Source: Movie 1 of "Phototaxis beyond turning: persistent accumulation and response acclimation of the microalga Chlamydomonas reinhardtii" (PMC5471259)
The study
The authors film swimming Chlamydomonas, as single cells and as populations, around a small localised light source, to describe how light affects their movement over seconds to minutes.

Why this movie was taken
It shows one light-on/light-off cycle from the population experiments, in which dark-adapted cells were given a series of identical cycles (15 s on, 90 s off). The cells, wild-type strain CC125, swim in a 7 mm wide, 1 mm thick chamber. They are seen by darkfield at 635 nm, with no fluorescent marker; image brightness is proportional to the local concentration of cells. The stimulus is 470 nm light from a 200 µm optical fibre, giving a roughly Gaussian spot (sigma 667 µm). Recording was at 12.2 frames per second; the movie's playback speed and the frames at which the light switches are not stated. No clock or scale bar is seen in the first and last frames; the largest radius analysed, set by the image size, was 958 µm.

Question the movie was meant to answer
Does the distribution of cells in the field change over a cycle of local light on and off, and if so where and how fast?

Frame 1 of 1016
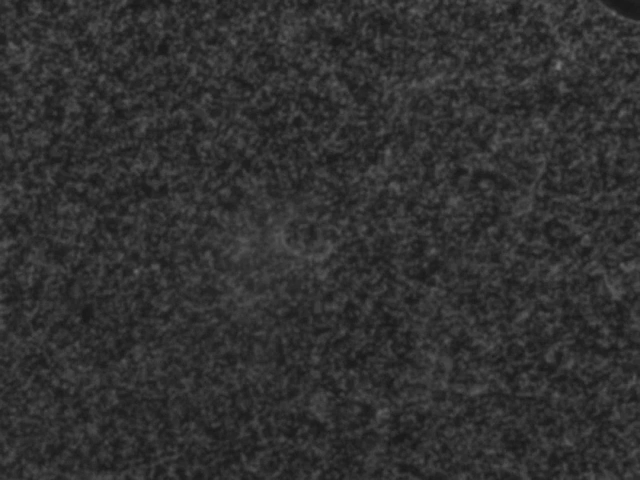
The chamber holds a dense suspension of Chlamydomonas, each a roughly 10 µm cell that pulls itself forward with two beating flagella at about 100 µm/s, rolling around its axis once or twice a second. As it rolls, its eyespot, a carotenoid reflector on one side of the cell, makes light reaching the channelrhodopsins in the overlying membrane flicker whenever the cell is not aligned with the light. From other work, the resulting currents and calcium entry alter the two flagella unequally, steering the cell toward or away from the source; the sign depends on light intensity and the cell's redox state. Blue light at 470 nm drives these receptors strongly, whereas 635 nm should barely excite them, so the cells can be watched without being steered. The experiment asks whether a local blue spot makes individual steering add up to a redistribution of the population, and how random swimming then undoes it.

The population is now dispersed: scattering cells give a fine, nearly even speckle across the field, with no strong cluster or cleared zone. A faint haze lies near the centre, around a small ring; it could be a slight surplus of cells left from an earlier cycle, or scatter from the optics. One frame cannot show swimming or whether the blue light is on.

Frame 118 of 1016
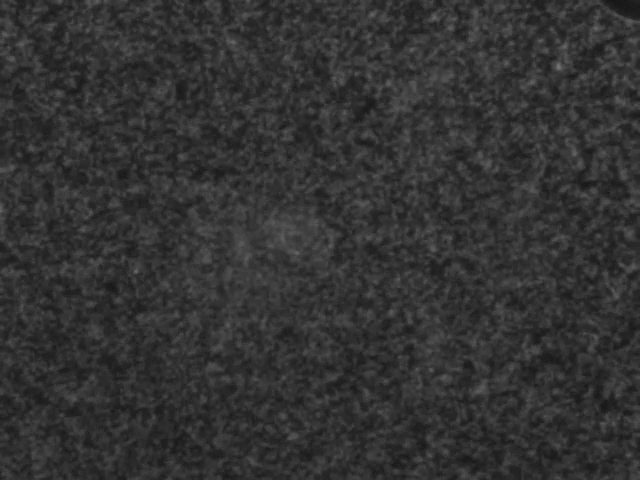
The cells are starting to be drawn toward the fibre, although the crowd is still barely visible. Just past halfway through this interval, near frame 65, the dark interior of the small ring brightens abruptly, over about half a second, and stays bright while the scattering around it is unchanged. The ring is probably the outline of the 200 µm fibre tip, so such a confined, sudden step most likely marks blue light coming on and leaking into the image.

From about the same moment the speckle of scattering cells, which had been rearranging in all directions, begins to shift on average toward the fibre from every side, and this inward drift strengthens to the end of the interval. Density responds later: scattering within a few hundred micrometres of the ring starts to climb only about 2 s after the step and is less than a tenth above its starting level by the end. That order fits steering. Channelrhodopsin signalling begins within milliseconds, and in other work a cell reorients in about 1 s (PMC7616094), but a crowd must wait for cells to arrive. The haze beside the ring persists while the speckle turns over, so it could be optical scatter or a small standing surplus of cells.

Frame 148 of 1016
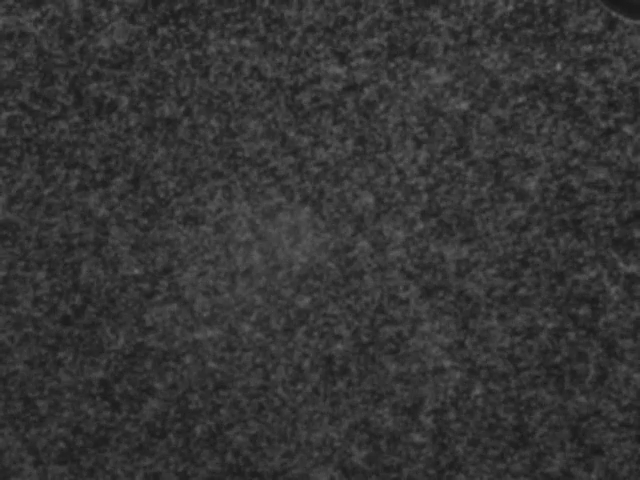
The cells are gathering toward the fibre from all sides. Scattering rises in every direction around the small ring, most strongly within about 500 µm of it and slightly less on the side where the haze already lay, so the earlier compact haze is now set in a broad, faint brightening. The ring blends into it because its surroundings are catching up. The speckle keeps turning over, so the cells are still swimming rather than stuck.

The speckle also shifts inward on average throughout, and by the end this drift has nearly stopped strengthening. Cells are therefore heading for the source: positive phototaxis, with channelrhodopsin signals turning them toward it. Slowing near the light would not by itself make cells travel inward, though it could add to the crowding. If the 958 µm radius reaches the nearest edge of the field and playback matches recording, the average inward drift on the outer slopes is roughly 30 µm/s, about a third of a typical swimming speed, as expected if many cells are aligned but not all. The excess is still weak, and no clear depleted zone has formed around it.

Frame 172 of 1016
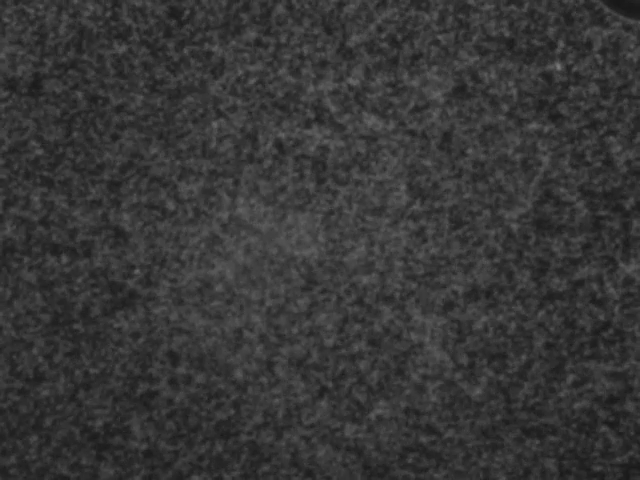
The cells go on gathering around the fibre, at an increasing rate and about equally from every side, so the brightening surrounds the ring and reaches several ring widths out. The corners of the field on the side away from the dark chamber feature become slightly darker, the first sign that outlying suspension is losing cells to the centre.

If the ring is the 200 µm tip, the crowd is about as wide as the light spot (sigma 667 µm), much wider than the tip. That suggests cells are responding across the whole spot. The inward shift of the speckle is as strong as before and is larger on the outer slopes than near the ring, so channelrhodopsin-driven steering is probably recruiting cells from well out in the beam, while each cell still wanders. At the recorded rate about 2 s have passed, or roughly 200 µm of swimming, so a broad, shallow rise is what such drift would give. Slowing in the light may contribute, but the directed motion shows that it is not the main cause.

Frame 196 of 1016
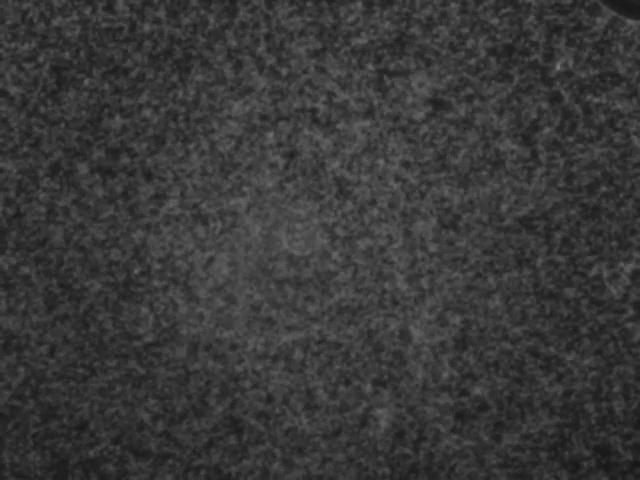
The cells keep accumulating around the fibre at a steady, faster rate, and the crowd gains on its inner slopes as much as at its centre. Scattering rises by a similar amount in every direction out to about 500 µm and less beyond, so the crowd strengthens without widening. The far corners away from the chamber feature darken further, which supports cells being drawn from there.

The surplus of cells over the starting state is slightly greater in a belt some 300 to 400 µm from the ring than right around it. Channelrhodopsin-driven steering across the spot could produce this shape. The light gradient is weak at the middle of the Gaussian and steepest about one sigma out, so inward drift should be strongest on the slopes, as the speckle's motion shows, and should fade toward the middle, letting cells pile up before they reach it. About 2 s have passed at the recorded rate, so cells can have moved only some 200 µm, and the profile is still developing.

One caution on scale: if the 958 µm radius reaches the nearest edge, the ring is only about 130 to 155 µm wide, so identifying it as the fibre tip is less certain.

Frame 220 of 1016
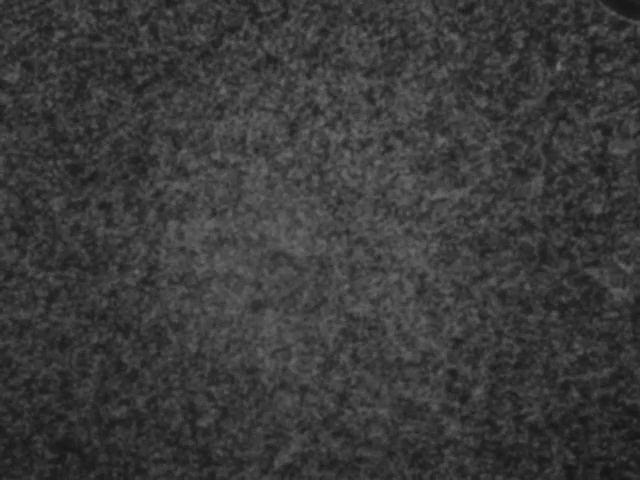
The cells are still gathering around the fibre at full rate, and the crowd now stands out as a broad plateau with a weak middle. The surplus rises by about a quarter in this interval alone, most in a belt around the ring, so relative to the starting density the crowd is becoming faintly hollow. The small ring has almost vanished, probably because cells over and around it now scatter about as much as it does. The speckle still shifts inward from all sides, so far more cells are entering than leaving, and the corners away from the chamber feature go on emptying.

On the scale set by the 958 µm radius, the crowd falls to half its height roughly 700 µm from the centre, close to one sigma of the light spot. That fits inward steering over the spot's sloping flanks, opposed by outward random swimming, which grows as the density gradient steepens. The weak middle could arise because the gradient vanishes there, because cells overshoot, or because the brightest light repels some of them. The haze near the ring makes its depth uncertain.

If the sudden filling of the ring marked light-on, and playback matches recording, the cells have had nearly 13 s of light, so switch-off should come soon.

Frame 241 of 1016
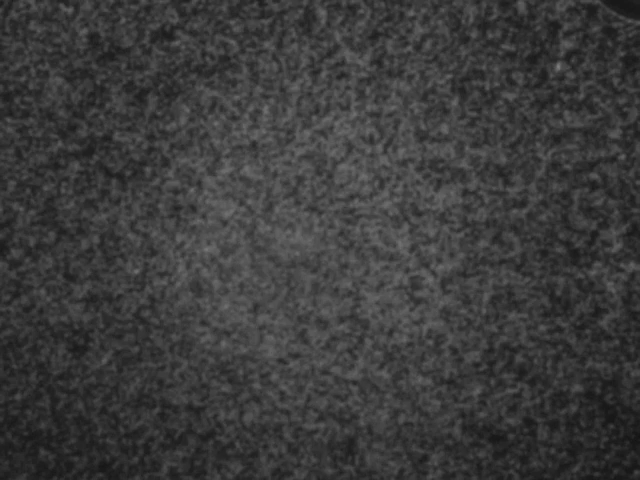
The cells are still accumulating as fast as before, so inward traffic clearly exceeds outward traffic. Scattering rises in every direction around the fibre, the outer corners away from the chamber feature keep darkening, and the speckle shifts toward the centre with undiminished strength. Constant drift through roughly 14 s of light at the recorded rate means the cells show no sign of adapting to the stimulus or turning away from it.

The gain is greatest in the belt some 300 to 450 µm out and smaller around the ring, so the faintly hollow form persists and no compact core develops. A small, smooth disc at the ring site remains brighter than its surroundings. It has been so since the ring filled abruptly, so leaked blue light at the tip is a better reading than extra cells.

The speckle is completely rearranged while the crowd grows, so swimming continues and the crowd must be renewed all the time. A cell at 100 µm/s needs about 6 s to swim straight across 600 µm, so many cells could by now have reached the middle or crossed it. Nothing yet shows the fading of inward motion expected after switch-off.

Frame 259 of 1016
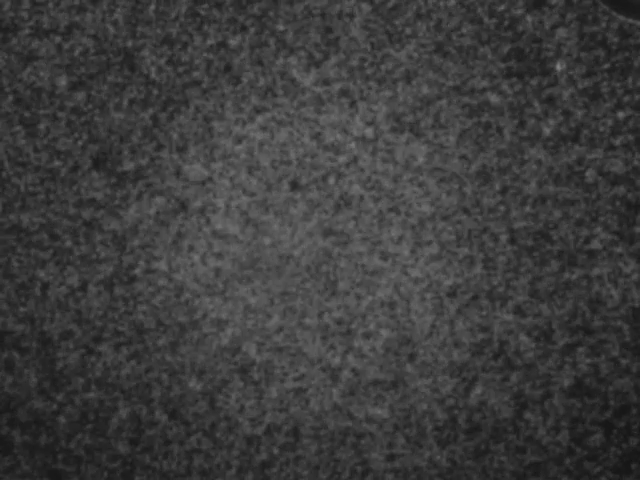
The cells are still gathering around the fibre: scattering across the crowd rises by more than a tenth of its surplus, most on the upper shoulder, while the outer flanks darken further, so the crowd stands out better from its surroundings. The inward shift of the speckle is almost as strong as before, so steering continues. The gain is gradual, and about 1.5 s at the recorded rate allows only some 150 µm of swimming, so cells already on the slopes of the light spot are the likely source.

The crowd remains broad with no compact core, and its surplus is about a fifth lower around the ring than in the belt outside it. This is as expected if channelrhodopsin-driven steering acts mainly on the slopes of the spot and only biases turning.

If the abrupt filling of the ring marked light-on, about 16 s have now passed at the recorded rate, slightly more than the stated 15 s pulse. Yet the ring's interior has not dimmed, so the light is probably still on and playback may run slightly slower than real time. Switch-off would end steering quickly, but the crowd should outlast it, because cells must swim away.

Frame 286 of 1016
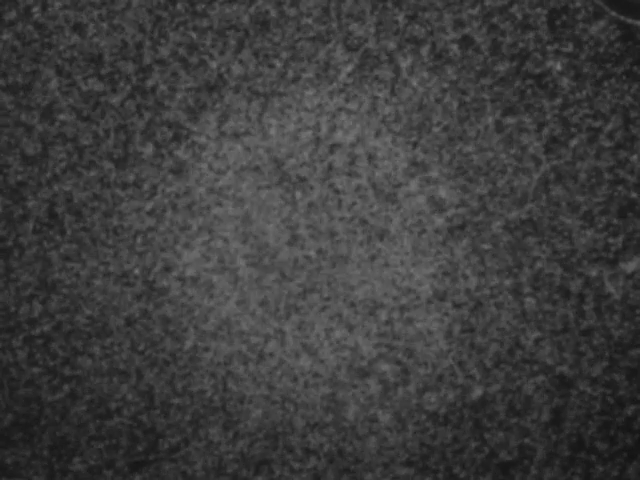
The light probably goes off near the end of this interval, after the cells have continued to pack inward for most of it. Scattering rises over the whole crowd, centre and belt alike, while the outermost flanks lose cells, so the crowd becomes denser and its edge slightly narrower and rounder. The belt still holds a greater surplus than the zone around the ring, so the crowd has no compact core.

Near frame 281 the ring's bright interior dims suddenly, within about half a second, mirroring its earlier sudden brightening, while the scattering around it does not fall. At the same time the inward shift of the speckle, constant until then, begins to weaken. Together these make light-off the best reading, though swimming cells make the ring's brightness noisy. The interval between the two steps is about 215 frames, or 17.6 s at the recorded rate, close to the stated 15 s if the movie plays at about 14 frames per second of real time.

Without blue light the channelrhodopsins should close within a fraction of a second, but cells already pointing inward need not turn at once, so some further arrival should follow. The speckle keeps turning over, so the crowd is still made of swimming cells.

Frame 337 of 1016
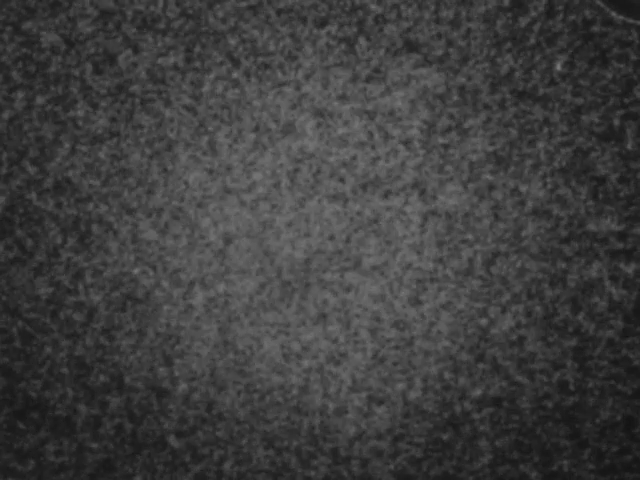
The crowd's growth is stalling, as expected once steering has ended, but its cells keep their inward course for a while. The inward shift of the speckle falls to about half its former strength soon after the start and less than a third by the end, and scattering on the belt, which had been climbing steadily, gains only a little more. The outermost flanks still lose cells, including the one facing the chamber feature at the corner, so cells from farther out are still coming in.

The form of the crowd changes too. The zone around the fibre, which had lagged, gains more than the belt and its deficit shrinks to about an eighth, while the shoulders 600 to 900 µm out rise on most sides, so the margin becomes softer and broader. Both changes fit cells that carry on roughly straight: those in the belt swim into and across the middle, and others spread outward.

If the light went off near frame 281, nearly 5 s have passed at the recorded rate. Channelrhodopsin signals should have ended almost at once, so the lingering inward motion is better read as persistence of heading than as continued attraction.

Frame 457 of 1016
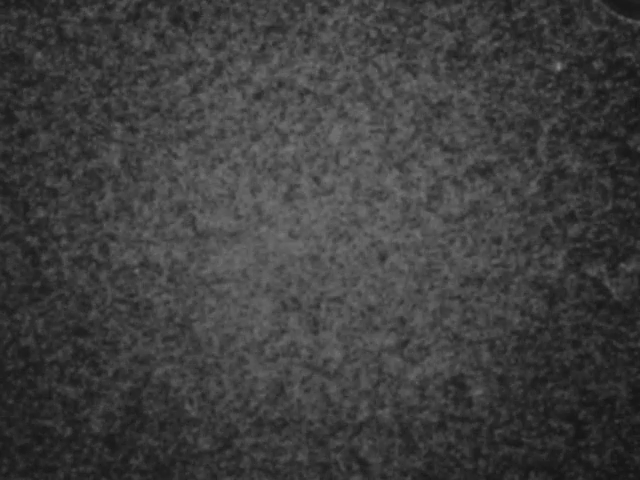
The crowd reaches its peak and then begins to disperse. For the first third of the interval the last inward-heading cells still arrive: scattering around the fibre rises until about frames 370 to 400, the zone around the ring catches up with the belt, and the hollow form is gone. The flanks are then at their emptiest. At the peak, scattering over the crowd is about three quarters above its starting level.

The average motion of the speckle then reverses. It is close to zero near frame 380 and clearly outward by the end, so more cells are leaving than arriving. The crowd loses about a tenth of its peak surplus, the outer flanks begin to brighten, and the crowd's middle shifts somewhat toward the upper shoulder because the opposite side thins first.

If the light went off near frame 281, inward motion took about 8 s at the recorded rate to die away, roughly the time a cell at 100 µm/s needs to swim straight from the edge of the crowd to its middle. Cells that keep their headings for several seconds would both prolong the gathering and delay escape, so the persistence of the crowd needs no continuing attraction, although a slow fading of the response is possible.

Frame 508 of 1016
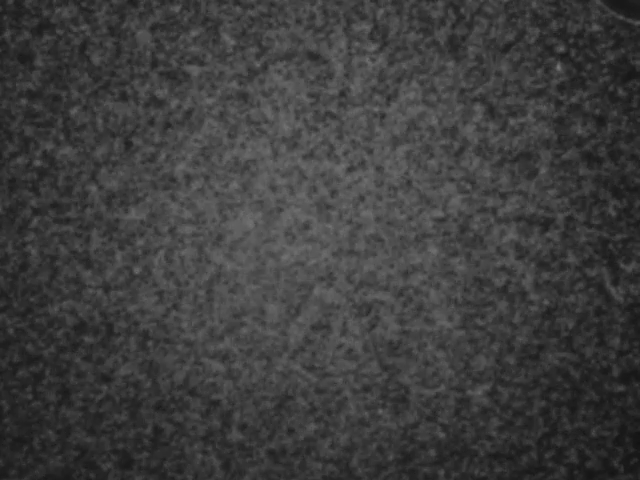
The crowd around the fibre is now clearly dispersing. Scattering falls across the whole middle of the crowd and on its shoulders, while the outer flanks brighten slightly in most directions, so the density gradient is shallower. The opposite changes in middle and flanks argue against simple lamp dimming. The speckle shifts outward on average from all parts of the crowd, and more strongly than at the start of the interval, so cells are carrying the surplus away.

Without blue light, channelrhodopsins should close within a fraction of a second, so steering ends almost at once; the population keeps the excess longer because each cell has to swim out. Cells leaving on scattered headings outnumber those coming in, simply because more start inside.

About 4 s have passed at the recorded rate, enough for some 400 µm of straight swimming. The crowd still holds about four fifths of its peak surplus and the flanks are still darker than at the start. If light-off fell near frame 281, this follows nearly 19 s of darkness, part of it spent by cells finishing inward runs and crossing the middle.

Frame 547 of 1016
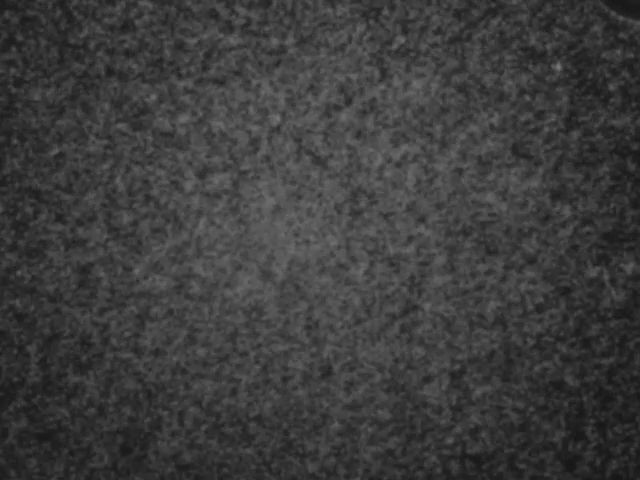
The crowd is continuing to disperse at its fastest rate so far. Its interior loses more than a tenth of its remaining surplus in this interval, and its boundary with the flank away from the corner feature is less distinct. A small, soft haze near the original ring site now stands out a little from the thinning plateau. It resembles the haze in the first frames, so it is more likely standing scatter from the tip or optics, or a small residual surplus, than newly attracted cells.

The speckle keeps turning over and its average shift is outward, as expected if channelrhodopsin-driven steering has stopped and cells are carrying the excess away on scattered headings. The outward flux should weaken as the density gradient flattens, so the last of the excess will fade slowly.

About 3 s at the recorded rate allows some 300 µm of straight swimming, yet a broad excess, about 70% of the peak, remains and the corner-side flank has only partly refilled. Together with the outward motion, this loss makes light-off secure, although the switch itself was only inferred.

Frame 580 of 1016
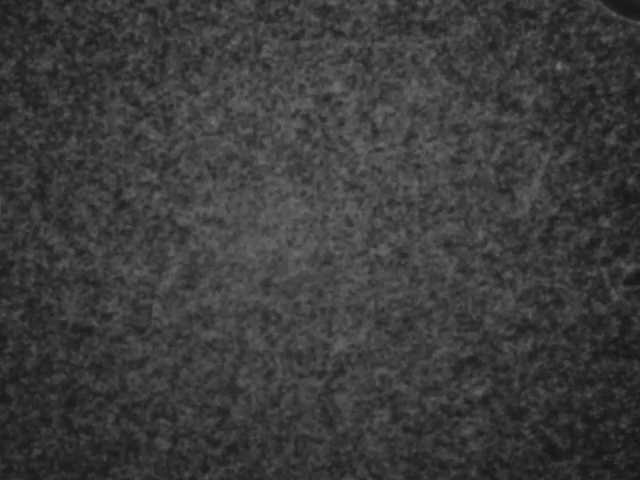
The crowd is still dispersing steadily. Cells keep exchanging places, as the turnover of the speckle shows, with a net outward shift, and the plateau loses about another tenth of its remaining surplus all around the ring while its margins move out slightly. Some flank regions brighten a little, though all remain below their starting level. A small elongated bright patch appears on the flank to the side of the crowd and lasts over a second. It lies over a thin fixed mark that is present in the first frames, so it may be a few cells there or the mark showing through, and is not a new gathering.

The timing is informative. If steering ended near frame 281, about 24 s have passed at the recorded rate and nearly two thirds of the peak surplus is still here. Much of that delay came before any net loss, while cells completed inward runs, so it should not be read as slow random spreading. Cells that held an inward course for several seconds after light-off must keep their headings for a comparable time, so random turning within a second or two cannot be the main reason for the slow escape.

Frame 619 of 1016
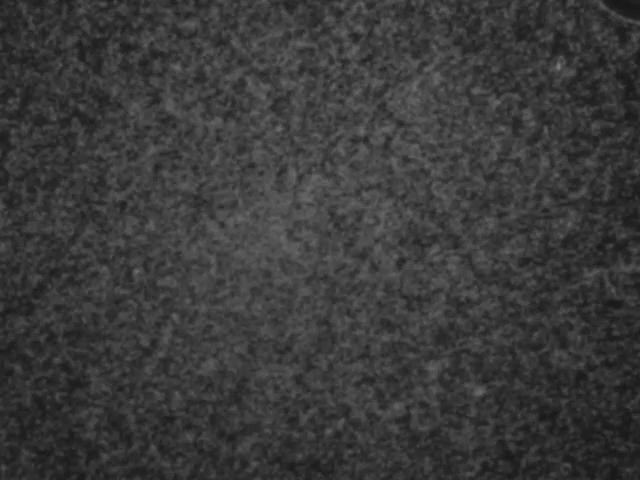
The crowd is still dispersing, and the corner-side flank is refilling. Scattering falls across the whole middle of the plateau by about a sixth of its surplus, while that flank rises a little and grades more gently into the crowd. A falling middle with a rising flank, together with the continuing outward shift of the speckle, is what outward swimming without channelrhodopsin-driven steering should give. The elongated patch beside the crowd has gone while the thin fixed mark beneath it remains. The soft haze near the ring site persists while the speckle turns over, again suggesting standing scatter or a small residual surplus.

At the end the crowd has slightly more than half its peak surplus. Its half-height radius has grown only slightly since the peak, by roughly 10 to 15%, because cells leaving the crowd raise a wide surrounding area at once instead of pushing out a sharp front. Swimmers that hold their headings for seconds spread in this way: each travels hundreds of micrometres before it turns, so the surplus fades in place as it is diluted into the whole field.

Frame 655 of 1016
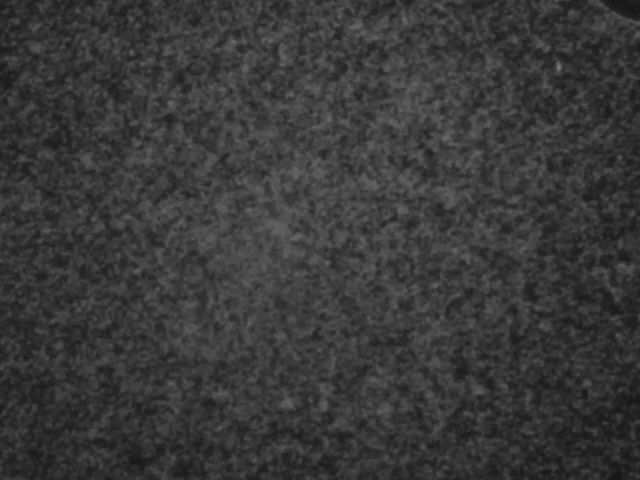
The crowd is still losing cells to its surroundings. Scattering eases across the middle and most on the shoulder toward the corner feature, so the density grades more evenly from there into the flank. The flank beyond holds close to its starting level and gains no more in this interval.

With channelrhodopsin-driven steering long over, no force pulls cells outward. Their scattered headings simply carry more cells out of the denser middle than in, which appears as a weak average outward shift of the speckle, and this net flow weakens as the gradient flattens. The speckle turns over completely while one bright speck near the corner stays fixed, probably a stuck cell or debris, which confirms that the rest are swimming.

The haze at the ring site keeps its compact form as the plateau around it fades, as standing scatter would. About 3 s have passed at the recorded rate. Slightly less than half of the peak surplus remains. Because the field was nearly even at the start, the remaining centre-to-edge contrast is mostly real cell density.

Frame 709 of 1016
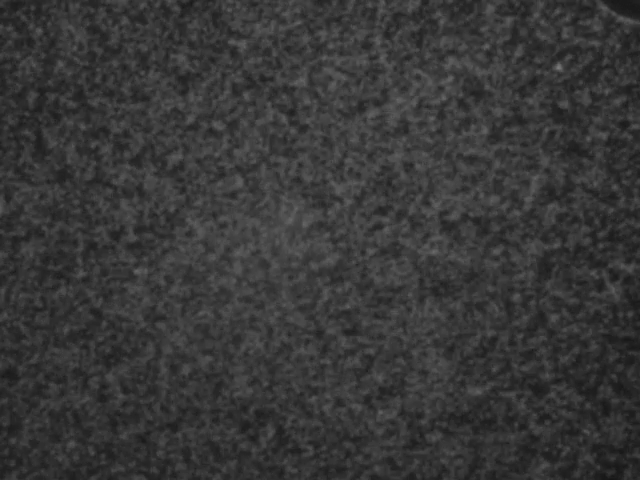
The crowd is still thinning into its surroundings, and by the end only about a third of its peak surplus is left. Scattering falls on all sides of the ring, including the shoulder toward the corner feature, and the interior no longer stands out clearly from the flank on the opposite side. The change is gradual but well beyond the flicker of the speckle. Cells still swim vigorously, since the speckle turns over completely within each second or so around the one stuck speck.

The corner-side flank is now back almost to its starting scattering, so its earlier darkness was real depletion that random swimming has refilled. The corners on the opposite side have also nearly recovered.

At the recorded rate the whole movie would last about 83 s, most of a 105 s cycle, so any slowing of playback must be modest. The delayed spread is better explained by cells finishing inward runs after the light went off. The haze at the ring site persists while the plateau around it fades, again favouring standing scatter over attracted cells.

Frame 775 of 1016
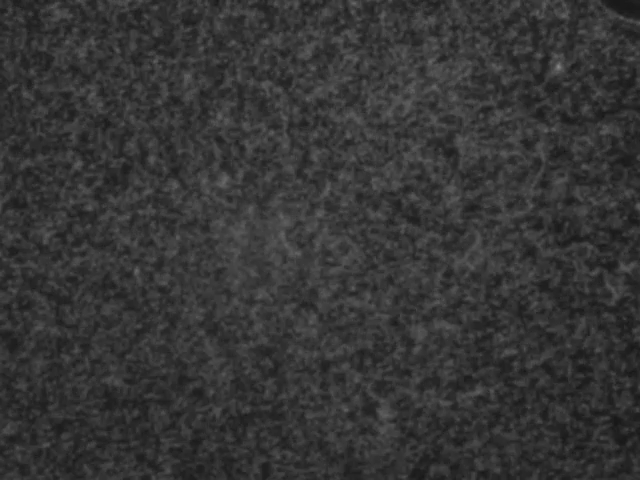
The crowd has lost more of its excess, and the suspension is approaching an even spread. Scattering declines gradually across the interior and the shoulders on all sides, by clearly more than the speckle's flicker. The plateau now barely stands out from the flanks. Without channelrhodopsin-driven steering, swimmers on scattered headings simply carry the remaining surplus outward, and the speckle's average shift is still weakly outward.

If light-off was near frame 281, about 40 s have passed at the recorded rate, and about a quarter of the peak surplus remains. Over the later part of the decay the surplus falls by a nearly constant fraction in equal times, as expected when cells spread into a large, almost empty surplus-free surrounding suspension on a scale similar to the crowd itself. The corner-side flank is close to its starting level, so its earlier darkness was depletion and not optics. The ring-site haze persists and is probably largely optical. A few thin lines on the side flank also stay put while cells turn over, so they are probably marks or stuck material.

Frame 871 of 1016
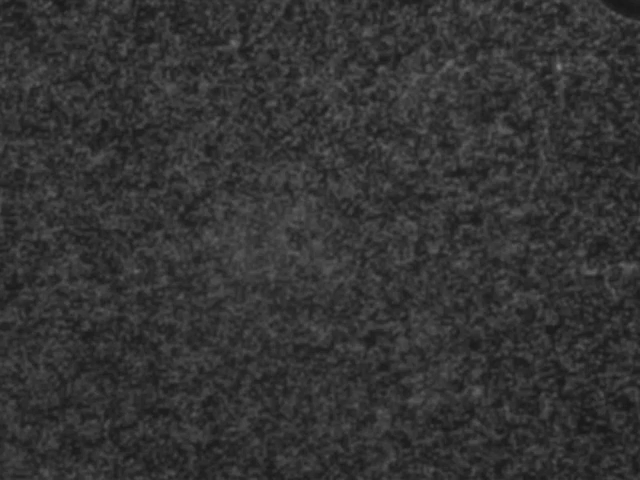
The population is now close to evenly mixed, but cells are still leaving the last of the crowd. The speckle turns over completely while the stuck speck and fine marks near the corner stay put, so the cells are still swimming. Scattering falls all around the ring, and most on the shoulder toward the corner feature, where the last recognisable part of the crowd had lain.

The remaining surplus drops from about a quarter to about a sixth of its peak over nearly 8 s at the recorded rate. With so shallow a gradient, departures only slightly outnumber arrivals, so the change is hard to see from moment to moment although it is clear across the interval. The outer flanks hardly change because the surplus leaving the middle is spread over a much larger area.

The field again resembles the opening frames: even speckle plus a compact haze at the ring site. The haze is probably mostly standing scatter, though a small lingering surplus of cells cannot be excluded.

